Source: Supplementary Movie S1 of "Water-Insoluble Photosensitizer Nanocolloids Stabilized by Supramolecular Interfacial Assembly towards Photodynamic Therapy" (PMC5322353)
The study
The authors make nanoparticles of the water-insoluble photosensitizer Chlorin e6 (Ce6) coated with a tannic acid-iron(III) shell. They test them in cultured MCF-7 human breast cancer cells and in tumour-bearing mice. A photosensitizer is meant to produce reactive oxygen species when lit.

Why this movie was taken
It is the control for a live-imaging test in which cells loaded with the nanoparticles are irradiated (635 nm laser) on a confocal microscope and their shape is followed. The caption calls these cells "control" under irradiated conditions; this presumably means no nanoparticles were given, but the paper does not spell it out. The file has a single panel, which appears to be transmitted light (bright field) with a pale violet tint; no fluorescent marker is described for this movie. The microscope used a 60x oil objective. There are 150 frames of 512 by 512 pixels; frame interval, total duration and scale are not given, and no clock or scale bar is visible in the first and last frames.

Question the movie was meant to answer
What, if anything, happens to the morphology of control MCF-7 cells during irradiation?

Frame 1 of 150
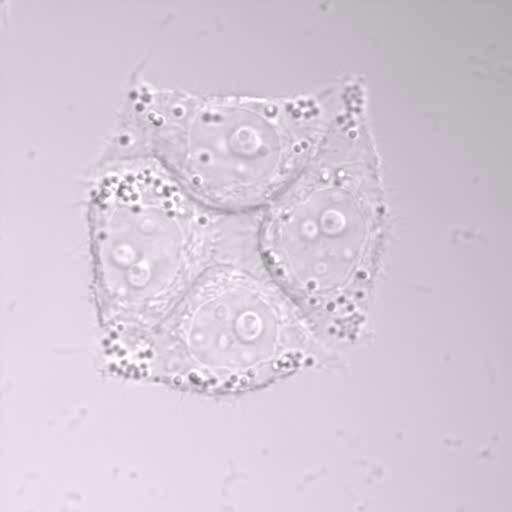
Four MCF-7 cells, a line derived from luminal breast epithelium, have spread on the substrate as a small cohesive island, as this epithelial line usually does through E-cadherin junctions. Each cell holds a large oval nucleus with one or more prominent nucleoli, consistent with the heavy ribosome production of a growing tumour cell. The intact nuclear outlines and absence of condensed chromosomes place all four in interphase. Around the nuclei the cytoplasm is finely granular and threadlike, probably mitochondria and ER. The round, highly refractile bodies clustered toward the cell corners are most likely lipid droplets, which MCF-7 cells are known to store (PMC9820888), although without a label some could be lysosomes or other vesicles.

The experiment probes whether 635 nm light alone harms these cells. Ce6 absorbs red light best at about 650-670 nm (PMC5794465), so loaded Ce6 would probably still take up some of this light and pass the energy to oxygen, producing reactive species that oxidise membranes and proteins; cells presumably given no nanoparticles lack that sensitiser, and their own pigments should absorb little red light.

At the start the cells look viable: they are flat and adherent, neighbours meet along closely apposed borders while leaving a small open space at the island's centre, and fine filopodia or retraction fibres fringe the free edge. No blebbing, swelling or nuclear shrinkage is visible, so this is the baseline against which any light damage must be judged.

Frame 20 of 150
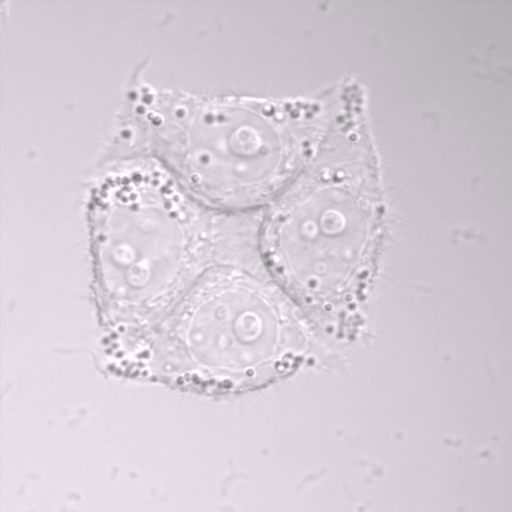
The four cells keep their shape while their cytoplasm stays mobile, as expected of living, metabolically active cells. The clearest movement is in the left-hand cell near the central junction: within the first four or five frames a droplet slides about one and a half diameters along the side facing the central space, then stops. It fades from dark through a ring to bright over the next ten frames while staying in place, so it probably first travelled and then settled at a different depth rather than changed in content.

Other presumed lipid droplets move less. Those capping the nucleus of the left-hand cell re-form into a looser arc, a pair beside the uppermost nucleus swings from side by side to stacked, and droplets along the lowest cell's free edge regroup. Small, uncoordinated steps like these fit droplets jostled by thermal motion and an active cytoskeleton; the one quick slide looks more like a brief pull. In other cells lipid droplets move bidirectionally along microtubules (PMC4446796), but the images cannot show a track or a motor here.

The nuclei, nucleoli, cell-cell borders and fine peripheral protrusions hold their positions, with no blebbing, swelling or retraction. If the laser is already on, the light has so far caused no visible injury.

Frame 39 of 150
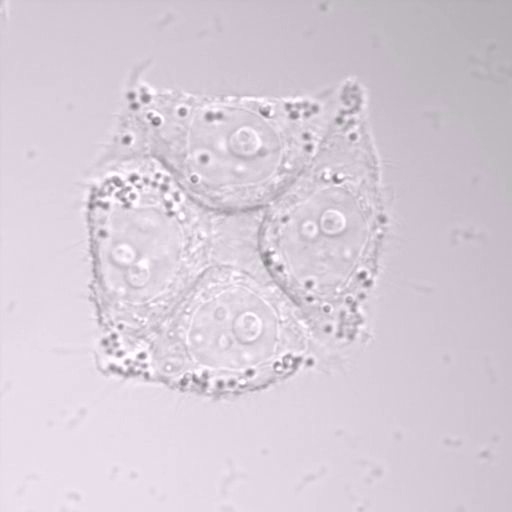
The cells keep remodelling their cytoplasm without changing shape, so the droplet traffic continues while the architecture that would reveal injury holds. Droplet mobility differs by location. In the left-hand cell, part of the nuclear cap packs into a denser clump through a series of small steps, and droplets along the lowest cell's free edge space out into a looser row. The two droplets beside the uppermost nucleus, stacked in contact at the start, come apart by a fraction of a diameter midway and then partly re-approach, so contact between droplets is loose. The pair and the single droplet overlying that nucleus barely move, probably because they are wedged between nucleus and plasma membrane or held by cytoskeleton.

No droplet crosses a cell, and neighbours do not stream together, which suggests local jostling within a confining cytoskeletal and ER network rather than sustained long-range transport.

At the left-hand cell's lower corner a thin, folded membrane edge becomes distinct beyond the droplets. It could be a small ruffle of the thin margin, or an edge already there that a slight focus change reveals. Nuclear outlines, nucleoli and cell-cell borders stay in place, with no blebs or swelling, so there is still no visible sign of phototoxicity. Morphology alone cannot exclude milder oxidative stress.

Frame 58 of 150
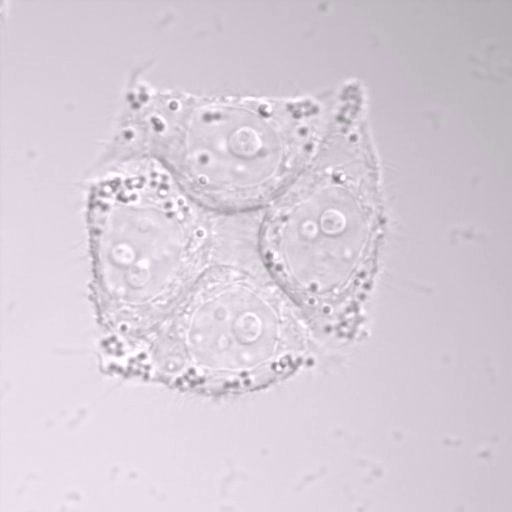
The cells continue their local droplet traffic with no change in overall form, and one droplet now shows how intermittent that movement is. It sits at the lower margin of the uppermost nucleus, stays put for roughly the first half of the interval, then shifts about one diameter along the nuclear edge. Such pause-and-move behaviour fits brief motor engagement or release from a cytoskeletal obstacle, though one short step cannot distinguish these.

Nearby, two touching droplets swing around each other until they overlap. They have probably stacked in depth, since no single larger droplet forms to indicate fusion. In the left-hand cell, the nuclear cap opens a gap between its main clump and the inner group, while droplets along the lowest cell's free edge gather into tighter clusters again, so the earlier spacing was reversible.

Nuclei, nucleoli, cell borders and peripheral protrusions remain in place without blebbing or swelling, so any irradiation so far has left morphology intact.

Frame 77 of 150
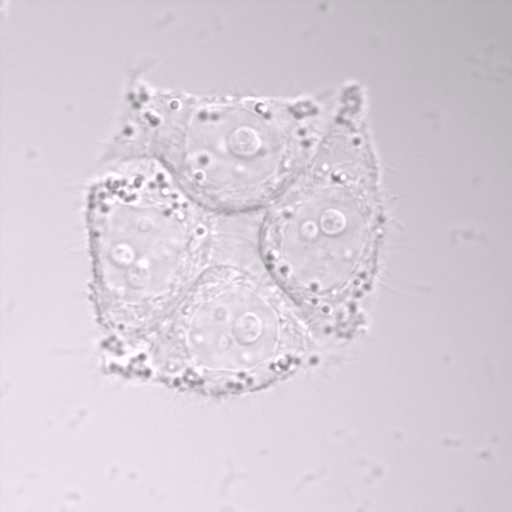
The cells still confine droplet traffic to short local rearrangements, and several of the earlier displacements now reverse. The droplet at the lower margin of the uppermost nucleus, which had stepped along the nuclear edge, drifts most of the way back. The two droplets beside that nucleus, apart for much of the last interval, return to near contact. Moves that undo themselves fit wandering within a loose mesh better than delivery to a destination.

In the right-hand cell, three droplets lie just inside the border facing the central gap; around the middle of the interval, one steps a fraction of a diameter away toward the nucleus and stays there while the other two hold. Such an independent step suggests a local tug or release from the cytoskeleton rather than bulk flow, although thermal motion could also produce it. At the upper margin of the uppermost nucleus, an overlapping bright and dark droplet become easier to resolve as two bodies, and the pair over that nucleus spreads slightly. In the left-hand cell, droplets in the nuclear cap reshuffle without dispersing.

About halfway through the movie, nuclei, nucleoli and cell borders remain unchanged, with no blebs or swelling vacuoles. The cells therefore show no delayed visible damage yet, though the light dose reached is unknown.

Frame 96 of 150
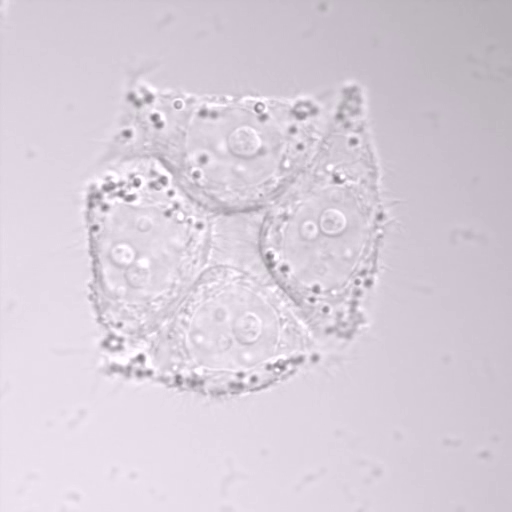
The cells keep rearranging droplets locally while holding their shape, and this interval shows the nuclear margin acting as a guide. In the left-hand cell, a small droplet leaves the inner group of the nuclear cap early in the interval and slides about two of its own diameters along the margin nearest the uppermost cell, fading to a faint ring as it stops. The isolated droplet beyond it later shifts toward it, so together they form a short chain following the nuclear curve, probably because droplets are squeezed into the thin cytoplasm there or held by perinuclear cytoskeleton. Another droplet of the cap swings up against a bright neighbour and later parts from it.

In the uppermost cell, the two droplets beside the nucleus separate again about midway through, mostly in one quick step toward the nucleus, then remain apart. That fits intermittent pulling or release rather than steady flow. The displaced droplet in the right-hand cell stays where it stopped.

Nuclei, nucleoli, borders and most fine peripheral protrusions remain intact, without blebbing or swelling; the folded edge at the left-hand cell's lower corner fades from view, either flattening or leaving focus. Continued droplet movement argues against gross cytoplasmic arrest, though thermal motion may contribute.

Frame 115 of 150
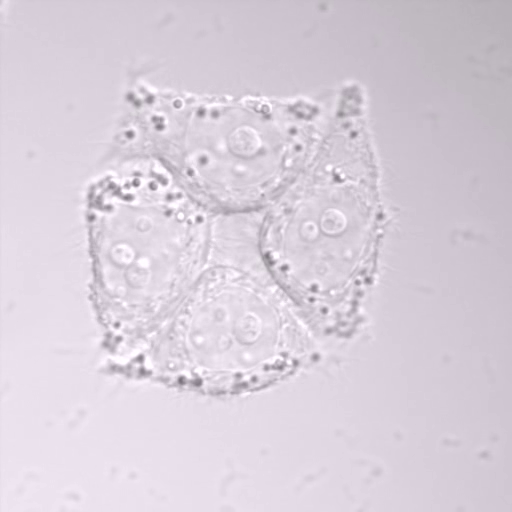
The cells still reshuffle droplets over short distances, and one cluster now shows that several neighbours can regroup together. At the lower corner of the left-hand cell, an open ring of droplets persists early in the interval, then collapses into a compact clump near its middle and stays that way. The droplets probably shifted as a loosely linked group, though rotation of the cluster in depth could look similar, and the ring's bright centre may be only the halo of the droplets around it.

Along that cell's outer edge, a single droplet moves about one diameter toward the nuclear cap. The isolated droplet of the perinuclear chain finishes its shift and now lies within about half a diameter of where it began the record, so its slide was reversible. Two droplets above the chain swing side by side, so the nuclear margin guides some droplets only loosely. In the uppermost cell, the droplet at the lower margin of the nucleus sets off again late in the interval, now in the opposite direction from its first step, and turns from a ring to solid dark, probably by changing depth. The single droplet overlying the nucleus stays put.

Nuclei, nucleoli and borders remain intact without blebbing or swelling. The long fibre at the uppermost cell's outer corner leans further over, or a second fibre at another depth comes into view, but the cell edge there does not withdraw. No visible phototoxicity has emerged.

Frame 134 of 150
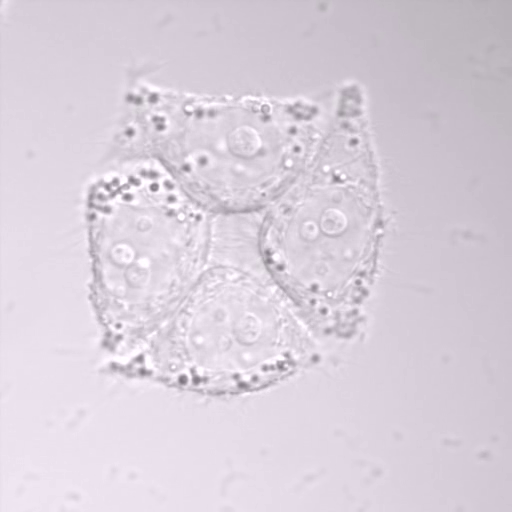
The cells keep repositioning droplets by short, independent steps, and one of those displacements now reverses. In the right-hand cell, the droplet that stepped away from its two neighbours beside the central gap, and that I described as staying where it stopped, drifts partway back late in the interval. A reversible move like this fits thermal wandering within a compliant cytoskeletal mesh, or a tether pulling back, better than delivery to a destination.

In the uppermost cell, a droplet near the free edge holds still, then moves about one diameter toward the pair overlying the nucleus and brightens, so it probably also changed depth. The droplet at the lower nuclear margin keeps moving the same way along the edge, one of the few displacements that carries on from one interval into the next. The left-hand cell's nuclear cap loosens, with droplets spreading along its edge toward the uppermost cell; with so many alike, I cannot follow each one. The compact clump at that cell's lower corner persists.

Nuclei, nucleoli and cell borders remain intact, with no blebbing, swelling or retraction, so visible phototoxicity is still absent near the end of the record.

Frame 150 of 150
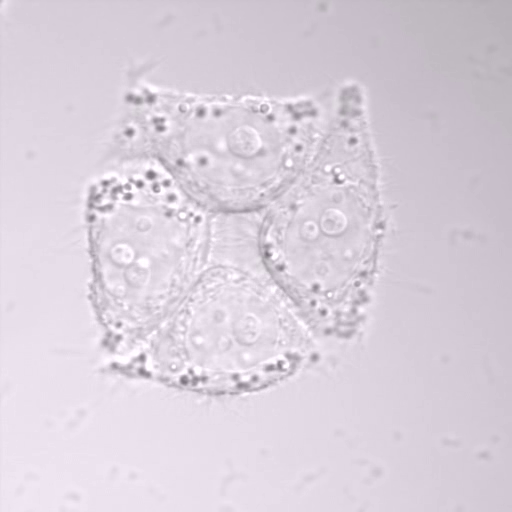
The cells end the record as they began it, with droplets still shifting locally inside an unchanged cytoplasmic architecture. In the uppermost cell, the paired droplets over the nucleus part by roughly half a diameter more, and the bright droplet near the free edge moves about half a diameter back from them and dims to a ring, probably by changing depth. The droplet at the lower nuclear margin creeps a little further along the edge and loses contrast. In the left-hand cell, two touching droplets in the nuclear cap come to look like one darker body late on; overlap in depth is likelier than fusion, given how earlier pairs came apart.

Fine strands across the central gap, probably filopodia or retraction fibres, also persist, so the cells around it still appear tethered across the open space.

Nuclei, nucleoli and outer borders remain intact without blebbing or swelling. If irradiated throughout, these presumably unloaded cells tolerated the light without visible injury, though dose, duration, sublethal stress and delayed death remain unresolved.

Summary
Four MCF-7 cells form an adherent island around a small open space. Their flat shape depends on substrate adhesion, cell-cell junctions and the cytoskeleton; intact membranes and ion balance prevent swelling. All four stay in interphase from frame 1 to 150, while presumed lipid droplets wander within this stable architecture, jostled by thermal motion and probably by motors and the cytoskeleton.

By frame 39 the left-hand cell's nuclear cap has repacked, and by frame 115 its lower-corner cluster has collapsed. Most displacements are short and several reverse. A droplet near the central junction slides one and a half diameters in the first five frames and is back within half a diameter of its start by frame 115. Another, at the uppermost nucleus's lower margin, steps one diameter one way by frame 58, drifts back by frame 77, then travels about two diameters the other way by frame 150. The single droplet over that nucleus moves less than a third of a diameter in the whole record.

The nuclear outlines soften while strands across the central gap sharpen, probably because focus drifted toward the substrate.

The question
The control cells show no gross morphological injury. The island's outlined area changes by less than 2%, three nuclei keep their size within about 1%, and borders persist, without blebbing, rounding or detachment. The uppermost nucleus holds its size to frame 77; afterwards its outline fades, so a change of up to about 5% cannot be excluded. Small edge structures do alter: a membrane fold at the left-hand cell's corner shows only mid-record, and a fibre on the uppermost cell changes slant. Local remodelling or focus drift could explain both.

The movie answers the question clearly for gross shape during the record, but only partly for light safety. It shows neither when the laser was on nor the dose, duration or temperature, and it covers four cells without a viability or oxidative-stress marker. In the paper's nanoparticle movies (S2), the cells also stay attached, but their labelled nuclei enlarge by roughly 10-20% in area and their bright-field outlines by about 3-9% in width. That fits light alone being harmless to shape and early swelling needing the sensitiser, but it is one field per condition and the frame intervals are unknown.

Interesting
1. Droplets gather mainly at the island's outer corners and free edges, with few at the central gap. This could reflect cell polarity within the island or simply available space around the nucleus. The pattern is clear; droplet identity and cause are uncertain. Neutral-lipid and lysosome dyes, with microtubule labelling in larger islands, would test this.

2. A droplet travels both ways along the uppermost nucleus's margin while another over that nucleus stays put. In other cells lipid droplets move bidirectionally along microtubules (PMC4446796), so perinuclear microtubules may guide the first, or thin cytoplasm may channel it. I am confident of the displacements, but not of the mechanism. Timed tracking with nocodazole or motor inhibition would separate transport from diffusion.

3. The large nucleolus in the uppermost cell has a distinct inner body at frame 1 but looks more mottled by frames 115 and 150. This could reflect internal remodelling or early nucleolar stress, but the lowest cell's nucleolus loses its crisp rim over the same frames, so focus drift is likelier; confidence is low. Z-stacks with fibrillarin and nucleophosmin markers, with and without light, would decide.

